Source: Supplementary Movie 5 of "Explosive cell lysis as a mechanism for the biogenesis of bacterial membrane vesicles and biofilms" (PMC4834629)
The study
The authors film living biofilms of the rod-shaped bacterium Pseudomonas aeruginosa to learn how DNA, cytosolic proteins and membrane vesicles come to be outside the cells, and test the role of genes in the R- and F-pyocin cluster, which is related to bacteriophages.

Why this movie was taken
To compare pyocin gene expression in single cells with what those cells do. Strain PAO1 carries plasmid pM0614-G, in which the promoter of hol (PA0614, a putative holin gene in the pyocin cluster) drives eGFP; green brightness reports activity of this promoter. The cells grow as an interstitial biofilm, between a nutrient gellan gum slab and a coverslip. No inducing drug is mentioned for this movie. Left panel: phase contrast; right panel: eGFP fluorescence of the same field (Nikon Ti widefield, x100 objective). The printed clock runs from 00:00 to 01:15, read as minutes:seconds; 16 frames, so about 5 s apart. The length of the black scale bar is not stated for the movie (1 µm in the related figure).

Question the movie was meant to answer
How does reporter level differ between neighbouring cells, and does it relate to what each cell does over time?

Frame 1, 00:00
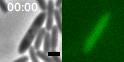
These *Pseudomonas aeruginosa* cells are packed side by side in a biofilm monolayer, each held in shape against its turgor by a peptidoglycan wall between two membranes. Their R- and F-pyocin cluster encodes phage-tail-like toxins along with phage-type lysis genes. From other work, the cluster is normally repressed and switches on in a minority of cells, typically through RecA after DNA damage. In phages, a holin perforates the inner membrane so that an endolysin can reach and cut the wall. Here the hol promoter drives eGFP, so the movie can test whether a cell that turns on this promoter behaves differently from its siblings.

At the start, one cell has the promoter strongly on, while its touching neighbours are barely above background. eGFP fills this cell from pole to pole, so its envelope still retains cytosolic protein, and it remains a rod. It is about twice as long as most neighbours and also wider, which probably reflects blocked division, as in an SOS response, though the frame cannot show the cause. Its phase-dense poles and paler, mottled middle suggest an unevenly distributed cytoplasm, perhaps a reorganised nucleoid. The brightness reports accumulated eGFP from earlier expression; it does not show that holin is acting yet.

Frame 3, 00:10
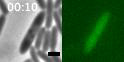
The reporter-on cell is still intact after ten seconds. It keeps its rod shape, its phase-dense poles and a pole-to-pole fill of eGFP at about the same brightness, so its wall is still bearing turgor and its membranes are still holding cytosolic protein. A steady level is expected over this time, because making and maturing new eGFP takes minutes. If holin is already in the membrane, it has caused no visible loss of cell contents.

The siblings are the ones moving. One short rod beside the bright cell swings toward its neighbour and narrows the gap between them, the rod above tilts and then swings back, one near the bright cell's lower pole slides away, and another enters along the open side. These jerky, reversible shifts are probably twitching, in which type IV pili extend, attach and retract; pushing by neighbours could add to them. The bright cell only shifts slightly at its lower end, which does not show whether its own pili are active.

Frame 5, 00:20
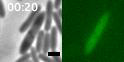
The sibling cells keep rearranging while the reporter-on cell holds its place. Between 00:15 and 00:20 a rod slides in along the bright cell's open flank and ends up nearly parallel to it. Covering much of its own length in under five seconds is far too fast for growth or passive crowding, so it was probably pulled by a retracting or suddenly released type IV pilus. Other siblings creep in beneath the lower pole and straighten up on the packed side, opening a gap there. None of them, including the newcomer, shows eGFP clearly above background, so this motility goes on with the hol promoter low or off.

The bright cell remains a straight rod with dense poles and an uneven middle, and its eGFP stays even and about as bright. Its wall has therefore withstood both turgor and this jostling, and its envelope shows no detectable leak, despite strong earlier promoter activity.

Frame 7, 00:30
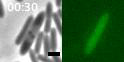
The reporter-on cell still stands as an intact rod, but it has become slightly paler in phase contrast by 00:25–00:30. Measured against its siblings, which also pale a little as the field brightens, it lightens by roughly a seventh, at the poles as well as in the middle. Its dense poles, paler middle and small internal dark patches were already there at the start, so this is not a new rearrangement of the cytoplasm. A slight overall dilution, as water enters through a failing inner membrane, would fit. However, the rod has not measurably widened, and the paling begins as another rod arrives alongside and the field brightens, so that rod's halo or a focus change could explain much of it.

eGFP still spans the pale middle at unchanged total signal, so this region is not empty, and no loss of cytosolic protein is detectable. The wall also still holds. This could be an early sign of envelope trouble, but neither holin action nor lysis is shown.

The flanking sibling slides further along it, and another leaves its lower pole, consistent with continued twitching.

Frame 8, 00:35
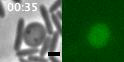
The reporter-on cell's wall has failed: within five seconds the long rod has become a round body, about half as long as the rod but more than twice as wide. Without a load-bearing peptidoglycan wall, turgor and membrane tension pull a cell into a sphere, and water can enter. If the body is as deep as it is wide, it holds roughly 1.6 to 2 times the rod's volume inside only 5–20% more surface, so the existing envelope could nearly cover it; squeezing under the gel could make the swelling smaller. The loss of the dense poles fits cytoplasmic mixing, with two dark patches left, perhaps condensed material. The suddenness suggests rapid wall cutting, as by a phage-type endolysin let through holin pores, though neither protein is seen. Osmotic shock of the whole field is unlikely, since the siblings remain rods.

About nine-tenths of the eGFP signal still fills the round body, so membrane continues to enclose most cytosolic protein: this is rounding, not yet bursting. The eGFP does not show which membrane that is; in phage lambda lysis, cells lacking spanins stop as spheres bounded by an intact outer membrane (PMC6139136).

The siblings touching it are turned and displaced, probably pushed by the widening body, with twitching adding to it.

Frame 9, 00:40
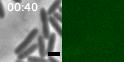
The round cell has burst: within five seconds its body has vanished from phase contrast and its eGFP has dropped to background. With the wall already failing, turgor probably stretched the remaining membrane until it tore. A small soluble protein such as eGFP can diffuse many micrometres in this time, so the released cytosol would quickly become too dilute to see. Bleaching would not remove the phase-dense body, and drifting out of focus should leave a blurred glow. Rounding was therefore a brief intermediate, lasting under ten seconds.

Only faint grey smudges remain in the open area beside the lysis site, possibly debris. DNA is presumably released too, but it is unlabelled, and any membrane fragments closing into vesicles are not resolved here.

The siblings keep their rod shape and density, so the explosion has not visibly damaged them. The flanking rod swings into the vacated space and those below tilt upward, probably through lost support and outflow, with twitching possibly helping.

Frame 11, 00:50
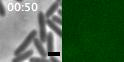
The surviving siblings close in on the space left by the lysed cell, and none follows it into lysis. The upright rod and those packed behind it shift toward the open side. The short rod below pivots about its lower pole until its upper end nears the flanking rod, while the lowest one slides away. This motion continues in modest steps ten seconds after the burst, when any outflow should be spent, so relaxed packing and twitching are the likelier drivers now.

All these rods remain phase-dense and straight-walled, so exposure to the released contents, which may include endolysin, causes no visible damage. In other Gram-negative bacteria the outer membrane shields the wall from outside enzymes, which would fit.

The siblings stay at background eGFP, consistent with a low or silent hol promoter. A very faint, diffuse glow, about 3% of the lysed cell's signal, appears near the lysis site by 00:50. It was absent just after the burst and follows no rod, so it is not clearly leftover cytosol; material outside the focal plane or video compression could produce it. The faint grey smudges persist on the open side, but cannot be identified as debris or vesicles.

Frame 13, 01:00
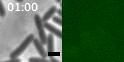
The surviving siblings move in separate jerks about 20 seconds after the burst, which favours twitching over lingering outflow. Until 00:55 most rods barely move, while the lowest one flattens and slides away. By 01:00 the upright rod has swung its upper pole toward the open side, with its lower pole shifting much less. The two rods touching its far flank move the same way, and one parts from the rod packed behind it. This group is probably carried by pilus retraction or release and by pushing at contacts. The long rod bordering the open area slips away roughly along its own axis, as expected if pili pull from a pole, although pili are not visible.

All the survivors remain phase-dense rods, without the internal paling that preceded rounding in the reporter-on cell. Their eGFP is indistinguishable from background noise, so strong reporter expression and lysis have still coincided in only one cell here, a correlation rather than proof of cause.

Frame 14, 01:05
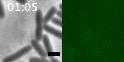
The survivors keep moving, now in different directions, which fits each rod being pulled by its own pili better than a shared flow or collapse into the vacated space. The upright rod slides roughly along its axis, away from the rods below, while its lower pole swings toward the open side and its upper pole swings partly back, undoing the tilt it had at 01:00. The two rods beneath it lean their upper poles toward the open side, perhaps pulled by their own pili or taking up room it left. The long rod bordering the open area flattens and backs away, widening the gap to its neighbour. Its shift, about a third of its length within five seconds, suggests a pilus retracting or suddenly releasing.

All of them remain uniformly dense rods, with no paling or rounding, and their eGFP stays at background. About 25 seconds after the burst, neighbours with low or silent hol promoter activity therefore still show no sign of lysis. The faint glow near the lysis site has grown to about 5% of the lysed cell's signal, yet it overlies no particular rod, so it does not show a sibling turning on the promoter.

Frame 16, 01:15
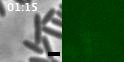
The surviving siblings keep rearranging to the end of the movie, and none visibly lyses. By 01:10 the long rod bordering the open area has almost certainly left the field: it was already backing out along its axis, and no rounding or eGFP release is seen, although five-second sampling cannot strictly exclude lysis. The remaining rods barely move until 01:10. Then the upright rod slides back along its axis, reversing its earlier shift, while the short rod beneath swings its upper pole into the open space. As the upright rod's lower pole now abuts the short rod's side, it may have pushed it round, with pili pulling one or both.

The survivors in view remain dense, low-reporter rods about 35 seconds after the burst. The weak glow near the lysis site is slightly stronger, at about 6% of the lysed cell's signal, but was there before the short rod's pole swung under it, so it is not evidence of expression in that rod. Neighbours thus differed sharply in hol promoter activity, and only the strongly expressing cell exploded. This supports a link between pyocin-cluster expression and lysis, but one cell cannot prove cause, which would need deletion of the lysis genes. In a related strain lacking xerC, deleting them stopped explosive lysis, although expressing cells still died more slowly (PMC8609362).

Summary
*P. aeruginosa* carries phage-derived pyocin genes that few cells express at a time, and in phages the related holin and endolysin open the cell from within. Here one long, wide rod had the hol promoter strongly on, while its touching siblings stayed near background. Until 00:30 its wall held it as a rod and its envelope retained eGFP at a steady total. It had dense poles and a paler, patchy middle from the start, and by 00:25–00:30 the whole cell looked slightly paler, from dilution or an imaging effect. By 00:35 it had collapsed into a wide, round body still holding about 90% of its eGFP signal, so its wall had failed before its envelope burst. By 00:40 the body and its eGFP were gone: turgor had probably torn the unsupported membrane, and the cytosol dispersed. Endolysin cutting the wall would explain this sequence, but no lysis protein was seen. The siblings remained dense rods until 01:15, shifting into the vacated space, partly by relaxed packing and probably by twitching.

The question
Reporter level differed sharply between touching neighbours: one cell was bright from pole to pole, the others near background (00:00–00:30). Only the bright cell rounded (00:35) and burst (00:40); no dim neighbour visibly lysed by 01:15, although some left the field. The movie therefore clearly shows the difference in expression, but answers its relation to fate only partly. Strong expression preceded lysis in one cell, during 75 seconds of observation. The brightness was already present at the start and did not visibly rise beforehand, so it marked the cell that would lyse without timing the event. In a strain lacking xerC, strongly expressing cells usually brighten until they lyse, but a cell without strong reporter occasionally lyses too (PMC8609362). Cause is not tested: SOS stress could separately drive both expression and lysis. Excitation light is not a necessary trigger, since another film of this study shows explosive lysis without it.

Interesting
First, the cell kept about nine-tenths of its eGFP signal while rounding (00:35). The retention is fairly certain; which membrane held the protein is not, because eGFP crossing holin pores could be trapped by the outer membrane. Lambda-lysing *E. coli* without spanins halt as outer-membrane-bounded spheres (PMC6139136), so outer-membrane rupture may have been a separate last step. Faster imaging with separate inner- and outer-membrane markers, plus a cytosolic one, would show the order of failure.

Second, the dense poles and patchy middle were present at least 30 seconds before rounding. A cell in the study's film without dye or fluorescence excitation looked similar before it rounded, so the pattern may mark a cell already committed to lysis. I am sure of the pattern, but not of the slight further paling at 00:20–00:30, which a neighbour's halo or field brightening could mimic. DNA and membrane-potential dyes, in wild type and holin or endolysin mutants, would separate these.

Third, siblings stayed dense and kept moving after the burst (00:40–01:15), so released contents caused no visible short-term harm. Outer-membrane shielding is plausible, twitching likely. A faint glow near the lysis site grew to about 6% of the cell's signal by 01:15 but followed no rod, so its source is unknown. Longer imaging with a permeability dye would test survival; a pilA mutant would test twitching.

